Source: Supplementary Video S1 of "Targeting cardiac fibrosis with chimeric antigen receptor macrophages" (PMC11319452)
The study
The authors equip macrophages with a chimeric antigen receptor (CAR) against fibroblast activation protein (FAP), a surface protein of activated cardiac fibroblasts, and test what these macrophages do to FAP-positive cells in culture and in a mouse model of cardiac fibrosis.

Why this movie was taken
It belongs to the culture tests, as live imaging to follow co-culture experiments. Mouse RAW264.7 macrophages stably express CAR-P (green): an anti-FAP single-chain antibody fragment, a CD8 transmembrane domain and the Megf10 intracellular signalling domain, tagged with GFP. They are mixed with human HEK293T target cells expressing FAP-P2A-mCherry-CaaX (red); the CaaX motif directs mCherry to the cell membrane, and mCherry stands in for FAP expression. Single two-colour view, 41 frames. Frame interval and total duration are not stated and no clock is printed. The scale bar is unlabelled; the related figure panel gives 25 µm, probably the same here.

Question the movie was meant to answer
How do the green macrophages behave towards the red target cells, and does any red material enter them; if so, from where and in what form?

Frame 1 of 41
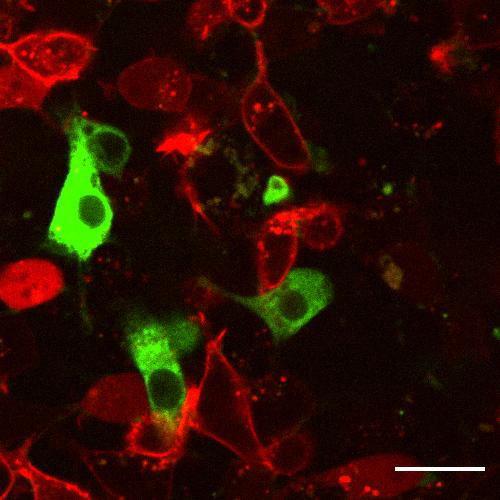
CAR-P macrophages here share a culture with target cells carrying FAP, and the test is whether antigen recognition leads to engulfment. The antibody fragment should bind FAP. In other work, macrophages with a Megf10-tailed receptor mostly bit pieces off mCherry-CAAX-labelled targets (trogocytosis), which depended on the signalling tail, with phosphotyrosine enriched at the contact (PMC6008046). A macrophage here may thus nibble off pieces or, less often, swallow a whole cell. Because P2A separates the two proteins, mCherry-CaaX follows target membrane rather than FAP itself.

At the start, the targets are mostly intact: mCherry outlines their plasma membranes and marks internal puncta, probably endosomes, while a few cells are filled more evenly, perhaps from high expression or an optical section grazing their surface. The CAR-P-GFP macrophages show the fusion throughout the cytoplasm but largely not in the nucleus, suggesting a large pool in internal membranes; free cleaved GFP would be expected to enter the nucleus. Several already touch or overlap targets; the brightest lies close to a heavily mCherry-filled cell and extends a thin process past it. That macrophage also holds a small spot positive for both markers near its edge, possibly earlier uptake, although one plane cannot exclude overlap. mCherry-positive fragments between cells offer a second source. Dim granules positive in both channels also ring an apparently unlabelled cell, so double signal alone does not prove uptake.

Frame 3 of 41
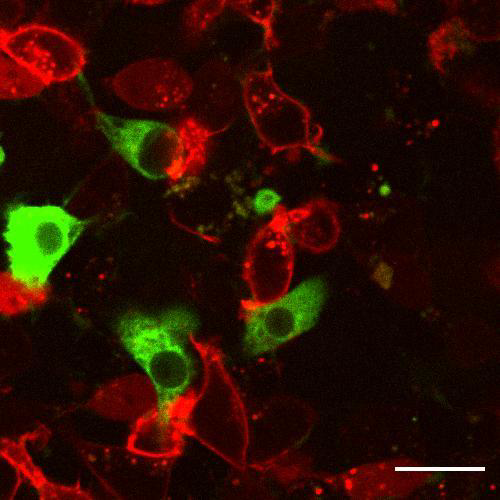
Two CAR-P macrophages have moved from being near targets to pressing against mCherry-rich material, the step at which the receptor could bind FAP. The brightest one pulled away from its dimmer neighbour and advanced onto the heavily filled target. That target was a smooth oval before contact and now has a ragged, mixed-signal border there, so its membrane is probably being deformed or gripped, though overlap in depth would look similar.

The freed neighbour kept a thin process toward the targets behind it while its body advanced onto an irregular, finger-covered mCherry-rich body, either a remnant or the ruffled surface of a target that lies mostly outside this plane. The mCherry lies partly over the macrophage's probable nucleus, which favours overlap or early wrapping over finished uptake. The other two macrophages stay against their targets, one having withdrawn its long process.

No piece has clearly detached and entered a macrophage. The earlier double-positive spot reached the cell's margin and is no longer distinct, so it remains weak evidence of uptake.

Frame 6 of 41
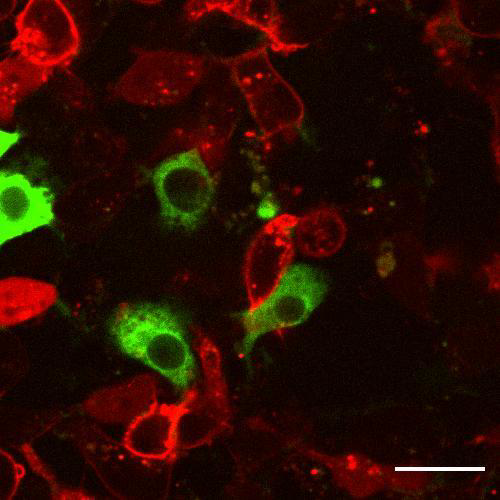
The CAR-P macrophages are mostly sampling targets, and contact alone does not commit them to engulfment. The brightest one narrowed its contact with the heavily filled target, let go and crawled away. The target is again a smooth, intact oval, so the ragged border I noted was reversible contact or overlap, with no visible bite. Its neighbour also parted from most of the irregular mCherry-rich body, which itself dimmed out of the plane, without gaining a comparable internal load. That weakens the early-wrapping reading.

Two uptake candidates appear. The macrophage beside the elongated target now spreads over its tip, where a bright mCherry foot has given way to dimmer, mixed signal within the macrophage's outline. In between, bright mCherry spikes showed at this macrophage's opposite margin and shrank again, so a target's foot or ruffle probably runs beneath the whole macrophage. Overlap in depth is therefore likelier here than wrapping or a bite. The lower macrophage has met a small mCherry fragment that first appeared just outside its margin and now overlaps its edge. Loose debris is therefore a plausible source, but internalisation is not yet shown.

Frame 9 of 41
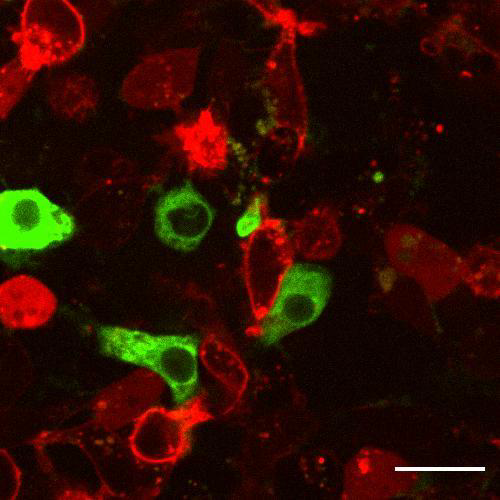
The CAR-P macrophages are still probing and repositioning, and one of my two uptake candidates has weakened. The elongated target has its bright mCherry foot again, just outside the macrophage that covered it, while the macrophage has drawn in its trailing process. The foot was therefore probably covered or out of plane rather than bitten off. The lower macrophage has stretched toward the heavily filled target along a faint process, probably actin-driven, while that target has rounded up without a visible bite. The mixed patch at this macrophage's edge is now hardly distinct. Because mCherry resists acid quenching (PMC3931630), rapid loss of signal in a phagosome is unlikely, and loss from the focal plane or slipping off fits better.

As the brightest macrophage crawls inward, its ruffled front forms pockets without mCherry, perhaps macropinocytic. Small double-positive spots at its rear could be earlier cargo, source unseen. Above the rounder macrophage, the irregular mCherry-rich body it had earlier overlapped brightens again in the same place and grows into a spiky mass. It is thus probably the ruffled surface of a whole target rising into the plane, not a remnant, and it has not been engulfed.

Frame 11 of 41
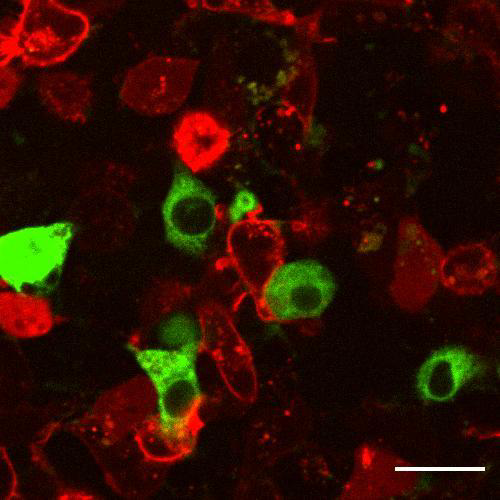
The lower CAR-P macrophage has changed direction. It draws in the arm it had stretched toward the heavily filled target and pushes its opposite end over a neighbouring target, whose bright mCherry protrusion now borders the macrophage's nucleus. Mixed signal fills the overlap, making this the strongest wrapping or nibbling candidate so far. However, the target's rim is still largely traceable, so the macrophage may simply lie over it. A small mCherry fragment stays at the tip of the withdrawing arm, stuck outside rather than swallowed.

The brightest macrophage returns to the heavily filled target, showing that its earlier release was not final. The rounder one extends a point to the formerly spiky target, which has smoothed into a compact, still unengulfed body. Beside the elongated target, the macrophage rounds up while the target's mCherry-lined foot curves beneath it and the target sprouts blebs and short processes: the targets deform actively too. Another macrophage has appeared at the far side, probably from another plane.

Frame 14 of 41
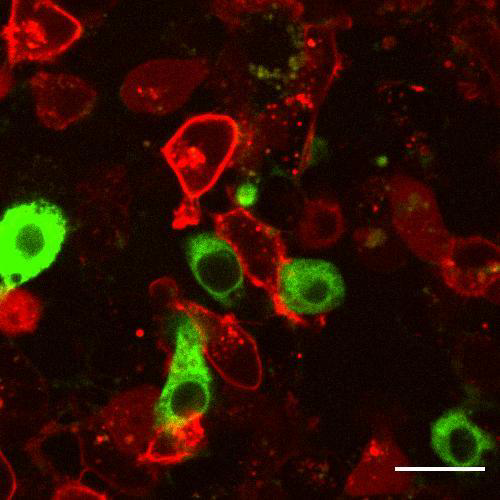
The brightest CAR-P macrophage now gives the best hint of nibbling. Where it grips the heavily filled target, it forms GFP-rimmed vacuoles, and one briefly holds a small mCherry spot. This could be a bite of target membrane or debris taken in with fluid. By the end the visible vacuole looks empty and mixed signal persists at the contact, so a target protrusion crossing the plane also fits. The target's section is smaller, but the cell remains intact.

The lower macrophage has withdrawn its arm, leaving the mCherry fragment outside, so touching debris did not ensure uptake. Its other end still overlaps the target, whose rounded rim has become angular and crumpled, suggesting pulling or wrapping without clear severing.

The formerly spiky target opens into a spreading, membrane-outlined cell and extends ruffled processes, so it is probably alive; its compact look was partly a grazing section. The rounder macrophage leaves it and presses against the elongated target, now flanked by two macrophages but not engulfed.

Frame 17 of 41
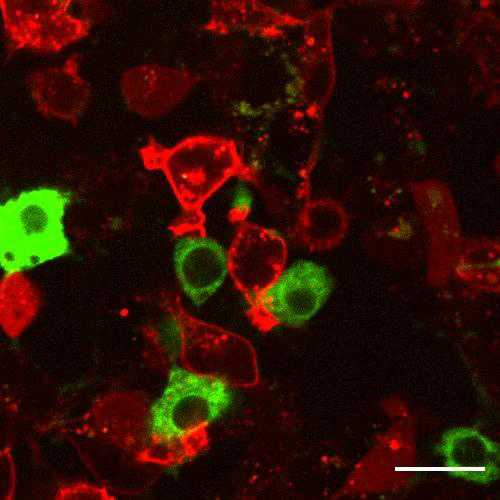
The macrophage contacts now pull on target membrane rather than swallow cells. The elongated target rounds up between its two macrophages and gathers its foot into a bright mCherry knob against one of them. By the end, mixed signal streaks into that macrophage's margin beside the knob. This is the best trogocytosis candidate yet because its source is traceable, but the knob still joins the target, so gripping or overlap remains possible. At the opposite end, the target's tip tapers into a second knob that meets a small GFP body, perhaps a macrophage process cut in section or a fragment. The two signals lie side by side, not one inside the other.

The brightest macrophage spreads, yet its vacuoles lack mCherry and its target stays whole, favouring fluid uptake over the bite I suggested. The lower macrophage shortens while staying over its crumpled target, without clear internal cargo. The formerly spiky target keeps extending ruffled protrusions, one reaching the rounder macrophage, so targets also initiate contact.

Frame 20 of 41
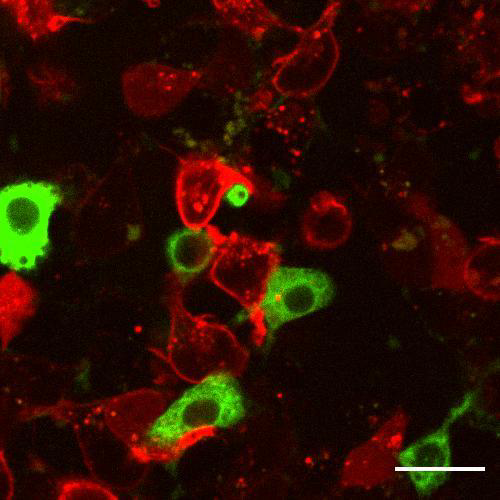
Nibbling has become more convincing at the elongated target. The mixed streaks where its knob met the macrophage have given way to a compact mCherry spot inside the GFP-filled cytoplasm, apparently separate from the target's rim, while the knob is drawn out into a ragged strand. A torn-off piece of membrane taken into a vesicle, that is, trogocytosis, fits best, although a protrusion crossing this plane is not excluded. The target itself stays whole.

The rounder macrophage contracts to a ring, and diffuse mCherry appears across its centre, then partly fades. With no bounded cargo and the signal lying over the probable nucleus, the adjoining target's membrane above or below it is likelier than uptake.

The small GFP body parts from the elongated target's other knob and becomes a vacuolated sphere cupped by the formerly spiky target, so here target membrane embraces macrophage material. The lower macrophage elongates as its crumpled target flattens into a band against it, still outside. The far macrophage sends out a long process while touching a filled target.

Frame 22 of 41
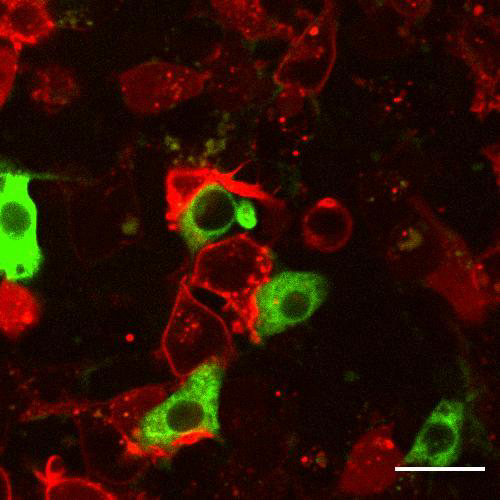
The rounder CAR-P macrophage crawls away from the elongated target and into the underside of the formerly spiky one, which it reshapes without engulfing. That target changes from an oval to a bright mCherry cap draped over the macrophage, with spikes and a broad arm running past the small GFP body. Pushing by the macrophage and active spreading by the target could both contribute. The mCherry haze over the macrophage's centre returns, then fades again as it moves, supporting overlap across a probable nucleus. The small GFP body now touches this macrophage, so it may be its process or a neighbouring fragment.

At the other contact, the internal mCherry spot persists and stays near the nucleus as its macrophage shifts, though it ends dimmer. This strengthens the trogocytosis reading, while the ragged target strand becomes beaded and remains outside.

The brightest macrophage replaces its ruffles with a long, thin process. The lower macrophage narrows toward a second target, its mCherry band still external.

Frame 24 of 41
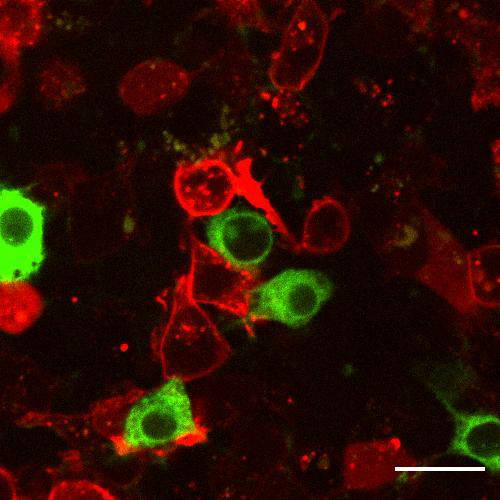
The rounder CAR-P macrophage has let go of the formerly spiky target without eating it, and now wedges between it and the elongated target, whose upper border flattens and tilts against it. Once freed, the formerly spiky target rounds up with a complete mCherry rim and internal puncta. The arm I assigned to it now appears as a solid spindle against that rim, so it may be a neighbouring cell or an extension joined outside this plane. The small GFP body stays attached to the macrophage, then is lost from view; it may have been a retracted process, but fusion is not visible.

At the other contact, the internal mCherry spot is no longer distinct. It probably left the plane, but the trogocytosis case weakens. The macrophage tapers toward the target, whose beaded material thins to strands without a matching internal load, so the target may have reabsorbed some.

The brightest macrophage has withdrawn its long process, and the far one has released its filled target intact.

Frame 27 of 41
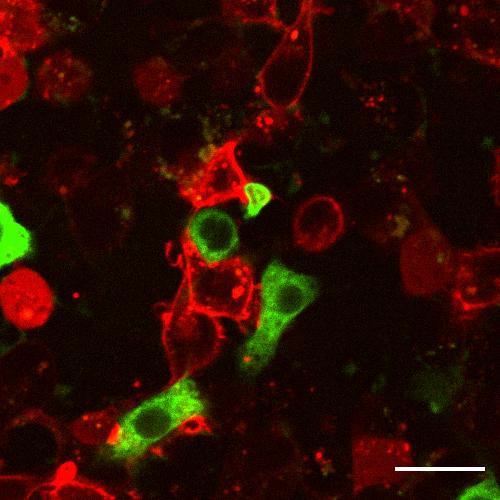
Partial uptake regains support: a small mCherry spot, about 1.5 to 2 µm across if the bar is 25 µm, appears just inside the margin of the macrophage beside the elongated target, where the tips of the target's frayed strands reach into that margin. One frame later the spot stands alone in GFP-filled cytoplasm, and it moves into a far arm as the macrophage detaches most of its body and stretches away, ending about 9 µm from the nearest bright target membrane. This sequence is the closest the movie has come to showing a torn strand tip carried off, though the break itself is not resolved and debris stuck to the surface could look alike. The target becomes compact and gains bright mCherry vesicles along the old contact, so it probably internalises some frayed membrane itself.

The small GFP body is back as a distinct rimmed body, so its disappearance was not fusion or retraction into the macrophage. The spindle shortens and merges with the formerly spiky target's outline, favouring my original reading of an arm. The rounder macrophage shrinks to a compact ring between targets, without cargo.

The brightest macrophage separates from the heavily filled target, which stays intact, and is leaving the field. Beside the lower macrophage, part of the mCherry band becomes a hollow loop, still outside.

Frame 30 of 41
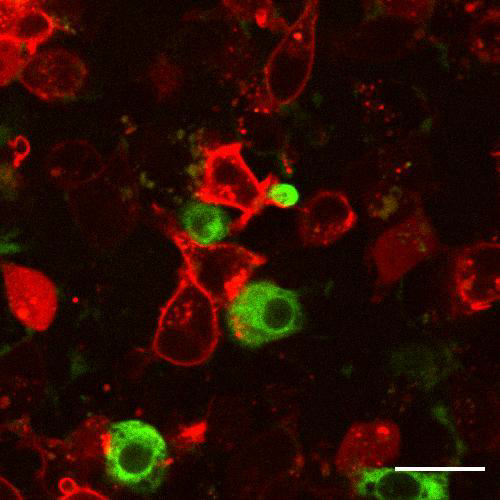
Partial uptake now has its best support, because the small mCherry spot travels with the macrophage beside the elongated target. As that macrophage retracts its far arm and rounds up, the spot stays distinct in its GFP-filled cytoplasm in every frame. Loose debris or overlap is therefore less likely, though firmly stuck membrane is not excluded. By the end, diffuse mixed patches have joined the spot along the margin that now faces a second, smooth-outlined target. These may be new cargo or simply overlap with that neighbour. The macrophage has also pressed back against the elongated target, whose bright mCherry material gathers at the contact. That target remains whole.

The lower macrophage stretches a thin tether to the target above, loses it and rounds up. That target closes into a smooth, intact outline. The hollow mCherry loop collapses into a ragged piece left outside.

The small GFP body shifts, briefly appears as two pieces, then becomes a compact sphere held by the formerly spiky target's protrusion. The vacuolated far macrophage, which had slipped round the edge of the field, comes back on the other side of the filled target it had released and touches it again, without visible uptake.

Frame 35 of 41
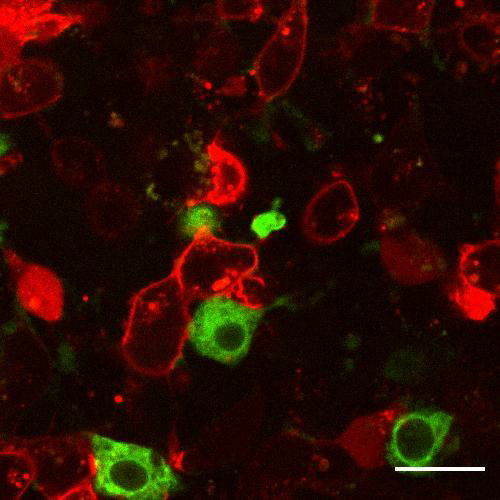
Contact is not becoming whole-cell uptake, and the best nibbling candidate becomes harder to follow. In the macrophage beside the elongated target, the mixed patches fade. The compact spot is still sharp at first, then dims to a faint point that can be followed near the cell's margin, on the side away from the elongated target. A vesicle drifting slightly out of the plane would look like this; sorting of the cargo would also fit, and digestion is unproven. The target's brightest mCherry lies inside its own rim, probably as internalised or folded membrane, and late loops trail over the macrophage's edge without visibly entering it.

The formerly spiky target contracts from an angular cell to a crescent and briefly leaves a bright mCherry cap on the rounder macrophage, then mostly withdraws it. That suggests adhesion and pulling rather than a bite.

The small GFP body escapes the target's protrusion, extends a knobbed tail that is then drawn in or shed, and changes shape repeatedly. It was held, not engulfed, and is probably a motile macrophage piece or a small section of a larger cell.

The far macrophage rounds, then spreads against its filled target, which tapers on the far side but stays intact. The lower macrophage flattens against its neighbour, still leaving the ragged mCherry piece outside.

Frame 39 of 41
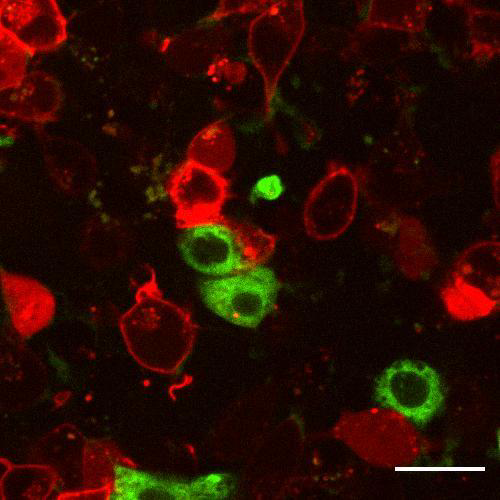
The CAR-P macrophages close in on the elongated target, and one again holds clear internal cargo. In the macrophage originally beside that target, the faint point left from earlier is followed one frame later by a compact mCherry spot, sharp near the nucleus on the side away from the target. From then on it travels with the cell as it pulls free of its other mCherry-outlined neighbour. This restores support for nibbling, and the same vesicle returning to focus is the simplest reading. Because the spot sharpens while the macrophage overlaps that neighbour's border, however, the neighbour is not excluded as a donor.

The rounder macrophage pushes down until the two macrophages touch, leaving only a small, puncta-rich wedge of the elongated target in this plane. Squeezing or displacement in depth fits better than engulfment, since no closed cup forms.

The formerly spiky target reopens and presses a ruffled sheet against the rounder macrophage, which flattens into a broad, mCherry-rich contact without visible entry. The separated neighbour ruffles, and a curled mCherry strand lies free beneath it, probably shed membrane. The far macrophage's filled target loses its taper and broadens, still whole.

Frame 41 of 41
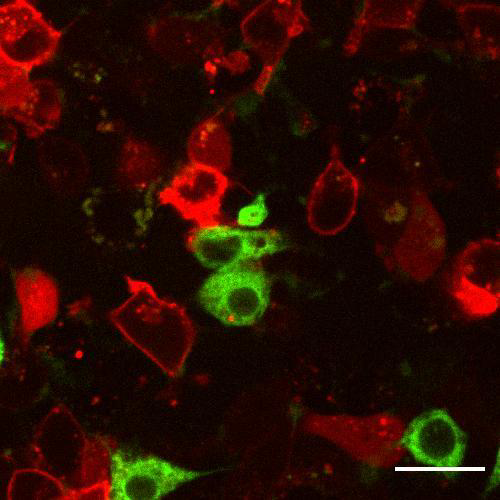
Partial uptake remains the best-supported outcome. In the macrophage originally beside the elongated target, the compact mCherry spot stays in the GFP-filled cytoplasm near the nucleus while the cell changes from angular to rounded. Such persistence favours a vesicle carrying target membrane, though its donor remains uncertain.

The rounder macrophage spreads an arm across the elongated target's last visible wedge, which first breaks into puncta and then nearly vanishes from this plane. The arm now holds a GFP-rimmed vacuole with only faint mCherry, far too small for a whole cell. Covering or displacement in depth is therefore likelier than engulfment, although a bite is possible. The small GFP body moves beside this arm without visibly fusing.

The formerly spiky target narrows its broad contact into a stalk, still attached. The far macrophage slides around its filled target, which tapers again but survives whole. The lower macrophage sends a thin process away from its targets.

Overall, these macrophages repeatedly grip and release targets; the movie supports small-particle uptake but shows no completed whole-cell engulfment. Without a control lacking the CAR, it cannot establish dependence on FAP recognition.

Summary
CAR-P should bind FAP on target cells, and its Megf10 tail should then drive engulfment; neither binding nor signalling is visible here. Times are frame numbers, since no interval is given. Through frames 1–11 macrophages probe targets, and the brightest grips, releases and revisits a heavily filled target without visible damage. During frames 14–20 contacts deform targets: the elongated target gathers its foot into a knob against a macrophage, the knob frays, and a compact mCherry spot appears in that macrophage's cytoplasm at frame 19, lost by 23. A second spot appears at the tips of the frayed strands at 25, is separate at 26 and travels with the macrophage, sharp until 31. It dims to a faint point at 32–36, and a spot is sharp again from 37 to 41, probably the same cargo. Meanwhile targets ruffle, round up and respread. By frame 41 two macrophages meet where the elongated target had been and it has nearly vanished from this plane, with no closed cup or cell-sized cargo to explain it.

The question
Partly answered. Macrophages crawl among targets, press on them, pull at their membrane and often let go. A little mCherry probably enters one macrophage as compact spots about 1.5 to 2 µm across (if the bar is 25 µm), not as whole cells (frames 19–22, 25–31, 37–41). The frayed foot of the elongated, still-intact target is the likeliest source, suggesting trogocytosis; frames 25–26 come closest to showing a strand tip carried off, but the break is not resolved. This fits other work, where most Megf10 CAR-P macrophages took bites over 1 µm from mCherry-CAAX targets within 90 minutes (PMC6008046). A neighbouring target is not excluded for the final spot. Loose debris is available, yet the clearest fragment touched stayed outside (frames 11–14). In the paper's second movie a whole mCherry-outlined body sits inside a GFP-filled macrophage from frame 17 to the end; nothing comparable appears here. A single plane cannot exclude stuck membrane, and the elongated target's fate is unresolved. Without a CAR-lacking control, FAP dependence is untested.

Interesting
First, CAR-P-GFP shows no build-up at contacts. In the macrophage beside the elongated target, GFP along the contact stays within about a tenth of the free edge (frames 12–35). Receptor clustering may be weak, brief or hidden by the intracellular pool. I am fairly sure of the pattern but not its cause. Surface-only CAR labelling, with phosphotyrosine or Syk staining, would test it.

Second, the elongated target gains bright internal mCherry along the old contact as its frayed strands disappear (frames 27–35). It may be retrieving damaged membrane, which could help it survive nibbling. I am fairly sure of the redistribution, unsure of uptake. Surface-pulse labelling, a membrane-repair reporter and endocytosis inhibitors would help.

Third, a small GFP body is cupped by a target, escapes, and extends a knobbed tail that it draws in or sheds (frames 20–34). It could be a motile macrophage fragment carrying CAR, or a section of a larger cell. Confidence is low. Z-stacks with a nuclear dye would distinguish these, and isolated fragments could be tested for FAP binding.

